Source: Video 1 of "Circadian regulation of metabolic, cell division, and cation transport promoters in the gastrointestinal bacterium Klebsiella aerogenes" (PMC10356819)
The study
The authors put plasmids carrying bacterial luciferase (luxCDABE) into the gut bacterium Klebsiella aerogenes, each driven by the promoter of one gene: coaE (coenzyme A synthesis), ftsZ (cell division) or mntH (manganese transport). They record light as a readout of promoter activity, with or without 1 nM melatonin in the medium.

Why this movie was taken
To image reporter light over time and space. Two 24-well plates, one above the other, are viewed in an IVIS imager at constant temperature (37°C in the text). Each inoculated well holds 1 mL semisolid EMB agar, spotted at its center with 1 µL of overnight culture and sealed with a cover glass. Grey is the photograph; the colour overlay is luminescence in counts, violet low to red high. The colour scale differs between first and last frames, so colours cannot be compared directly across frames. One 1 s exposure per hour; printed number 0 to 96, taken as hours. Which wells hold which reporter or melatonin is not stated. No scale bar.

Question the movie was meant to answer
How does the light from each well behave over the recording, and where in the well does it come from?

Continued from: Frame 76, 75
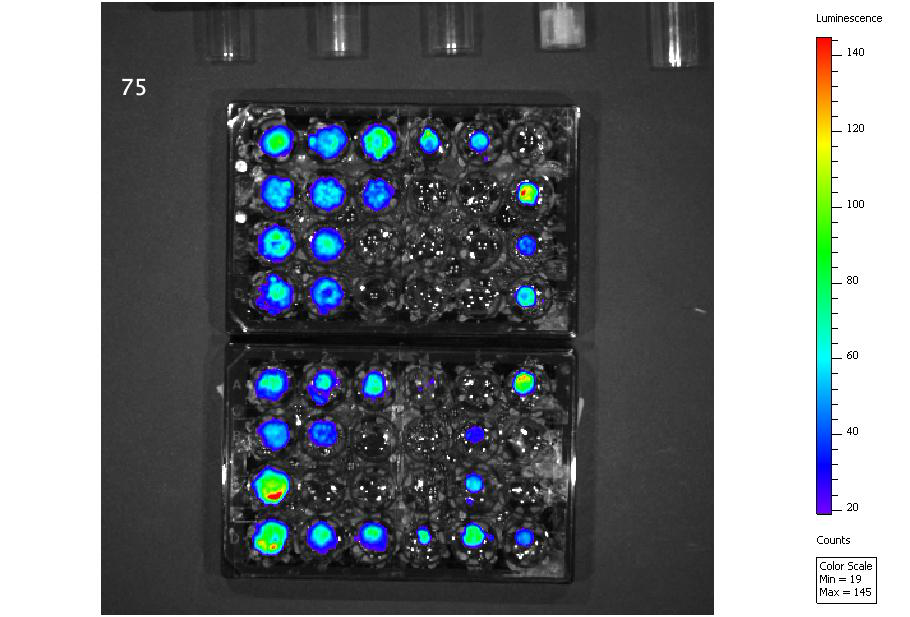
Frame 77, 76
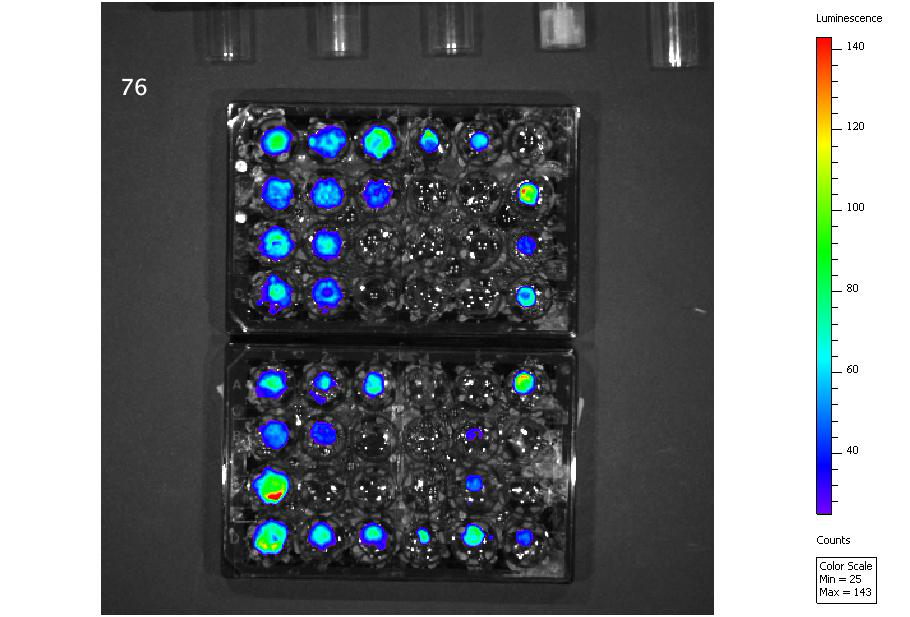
The populations barely change over this hour, and the plateau holds. The scale maximum stays level (145 to 143 counts), and lower C1 keeps its crescent against the same wall, so those cells still have oxygen and FMNH2 for luciferase. The apparent shrinkage of many colonies is mostly the threshold rising from 19 to 25. It trims dim margins in columns 1–3, separates the center of lower A2 from its outer arc, and leaves only a fragment of lower B5, whose cells were already near 30 counts.

Lower C5 dims slightly and the hot spots in lower D1 soften from about 130 to 120 counts, in keeping with slow run-down, though one hour is little more than flicker. The core of upper B6 stops rising, dropping about 5%, so the supply behind its gain since 70 is no longer improving. No dark well revives, and nothing suggests a shared rhythm.

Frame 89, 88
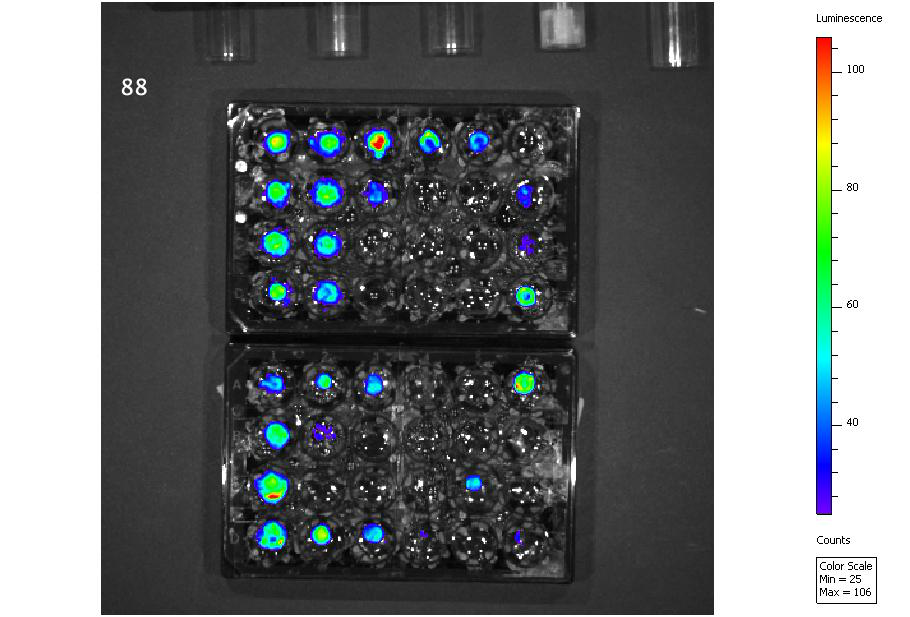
The plateau gives way to further, uneven failure. Upper B6 declines steadily from about 120 counts at 76 to 85 at 80, then faster to 63 at 82 and just over 40 by 88, so the better oxygen supply I suggested at 75 was at most brief. Lower D5 dims from about 80 counts at 80 to a dim-centered ring of about 60 at 83, a fragment at 85 and nothing by 86, while D4 holds near 70 until 84 and fades to below 30 by 88. These drops over a few hours suggest loss of oxygen or FMNH2, and the ring again fits center-first failure.

Other populations lose their margins but brighten their cores by roughly a tenth to a quarter: upper A2, A3, B1 and B2, and lower B1 and D2. The threshold stays at 25, so the shrinkage is not a display effect. Drying may disable edge cells or draw the agar inward; renewed promoter activity is possible but not required. Upper A3, however, loses almost half its footprint in one hour at 87 with its peak unchanged, which is too fast for cells and probably optical. The lower C1 crescent wanes from 143 to about 100 counts by 83, then holds. These staggered changes show no shared rhythm.

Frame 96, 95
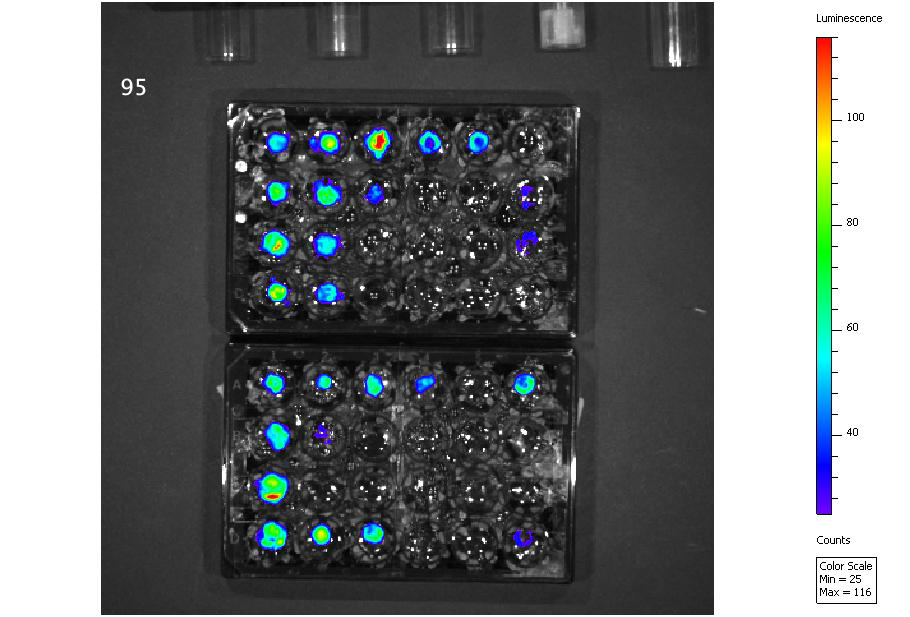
The populations still fail one by one, but one dark colony comes back. Upper D6 goes out from the inside: its ring of about 60–75 counts dims hourly, its center darkest, and is gone by 92, again center-first failure. Lower C5 fades from about 50 counts to nothing over the same hours. Lower A6 slips slowly to about 80 counts by 93, then dims to about 70 by 95, and upper A1 loses about a third.

Lower A4, almost dark since 73, instead climbs steadily from specks at 90 to nearly 50 counts at 95, with the threshold fixed at 25. Some of its cells had therefore stayed viable, or at least metabolically competent, so prolonged darkness need not mean death, as I leaned toward at 49. Renewed oxygen or FMNH2 is probable; regrowth or promoter activity is possible.

Cores of upper A2, A5, C1 and D1 and lower A1, A3 and D3 also brighten by roughly a fifth to two-fifths, and the lower C1 crescent edges up from about 105 to 115 counts. Opposite trends in neighbouring wells still show no shared rhythm.

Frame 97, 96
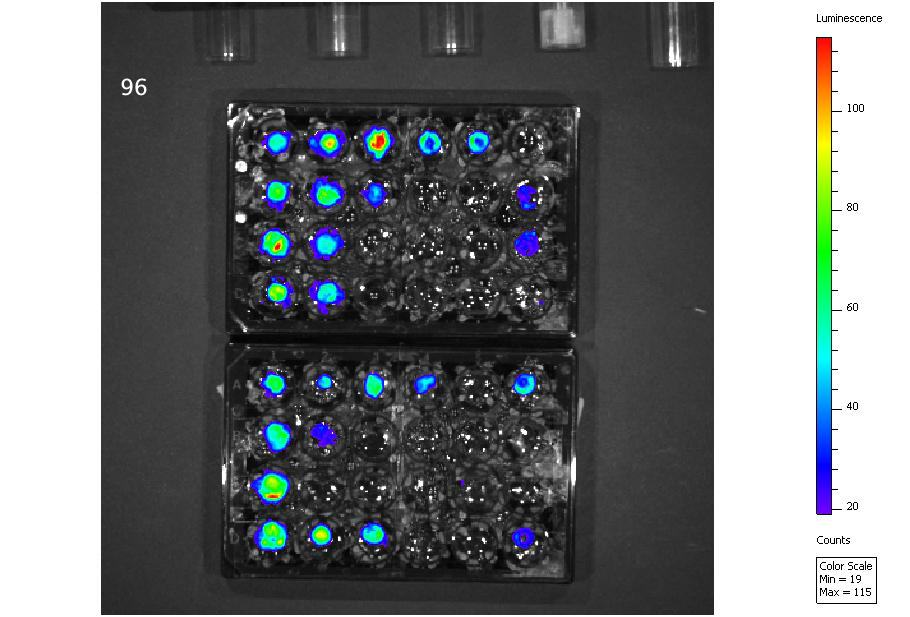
The populations barely change in this last hour. The scale maximum is level (116 to 115 counts), and the apparent regrowth at colony edges is mostly the threshold falling from 25 to 19. That drop fills in upper B6 and C6 and lower B2 and D6, and restores dim skirts around many cores in columns 1–2. Edge cells there had therefore faded rather than shut off, so the disabling by drying I suggested at 88 was at most partial.

Lower A4 holds its regained 45 or so counts, so its cells still supply luciferase with oxygen and FMNH2. The core of upper C1 gains slightly. Lower A2 dims by about a fifth, near its recent flicker, but lower A6 loses a further sixth and its center is now darkest, continuing its failure.

After 96 h about half the wells still glow, mostly in columns 1–2 and row A, at roughly a hundredth of peak brightness. Light arose at the inoculation points, spread or shifted to margins in some wells, then mostly returned to cores, without a visible shared rhythm.

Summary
*Klebsiella aerogenes* carrying luxCDABE emits light when its reporter promoter drives luciferase and the cells can supply FMNH2, aldehyde, energy and oxygen. The light therefore reflects promoter activity, cell number and metabolism together. One well glowed faintly at clock 0, and all 48 glowed by 3. The scale maximum peaked at 12,321 at 7 (saturated at 6 and 7), then fell to 6654 by 12, probably as dense cells under the cover glass ran short of oxygen or entered stationary phase. Summed light peaked near 8 in columns 4–6 but near 15 in columns 1–3, whose populations kept spreading; by 21 nearly all of these had dim centers and bright rims or crescents. The plates were probably handled between 24 and 25. From 24, single wells failed, some reversibly. By 49 the maximum was 527, and many wells in columns 4–5 went dark by 61. Lower D1 and then C1 revived beside a wall, cresting near 62 and 66–67. A near-plateau around 75 gave way to further losses. At 96 about half the wells still glowed, with a maximum of 115.

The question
The movie answers this partly. Every well rises in the first hours (clock 3), and most then decline unevenly for days, with separate blackouts and revivals (24–25, 30–31, 49, 61–73, 90–95). Light begins at the inoculation point, spreads or shifts to rims and wall-side crescents in columns 1–3 (21), stays compact in most of columns 4–6, and later comes mostly from cores, with the lower C1 crescent persisting (75, 96). I saw no rhythm shared across wells: among the 25 wells lit throughout 26–96, a common daily swing of 10% would have stood out and did not. Wells out of phase with one another, or a rhythm in one reporter group, are not excluded. In earlier recordings of a motility reporter in this species, phases scattered without melatonin and aligned with it (PMC4709092). Without a well key, the movie cannot separate coaE, ftsZ, mntH or melatonin effects.

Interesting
1. Darkness can be reversible. Lower C3 went mostly dark at 24 and relit at 25, across the handling; upper A6 was out at 30 and back near 900 counts at 31, with no handling visible; lower A4, nearly dark from 73, climbed to about 45–50 counts by 95. Some cells probably survived with luciferase starved of oxygen or FMNH2, though liquid on the cover glass might explain the brief blackouts. I am fairly confident that some A4 cells stayed metabolically competent. Test with oxygen sensors, a constitutive lux control and viable counts.

2. Activity was organized within colonies: centers often dimmed first, and hot crescents formed at walls, returning decades of hours later at the same sites in lower C1 and D1. This probably maps oxygen or nutrient supply; confidence is moderate. But some footprints, mostly in columns 4–6, grew slowly and then halved within an hour at nearly constant peak brightness (upper B6 at 40, 55 and 70; upper C6 at 61). Cells cannot retreat so fast, so droplets or liquid probably reshape some glows. Test by opening or sealing one edge, with photographs at every exposure and a constitutive fluorescent protein marking cells.

3. Columns 1–3 spread more, and at 96 15 of 16 wells in columns 1–2 still glowed, against about 7 of 24 in columns 4–6. Reporter or treatment may affect spreading or persistence; melatonin increases spreading of this species (PMC4709092), but the layout is unknown. The difference is clear, its cause is not. Test with randomized layouts, blinded decoding and motility assays.

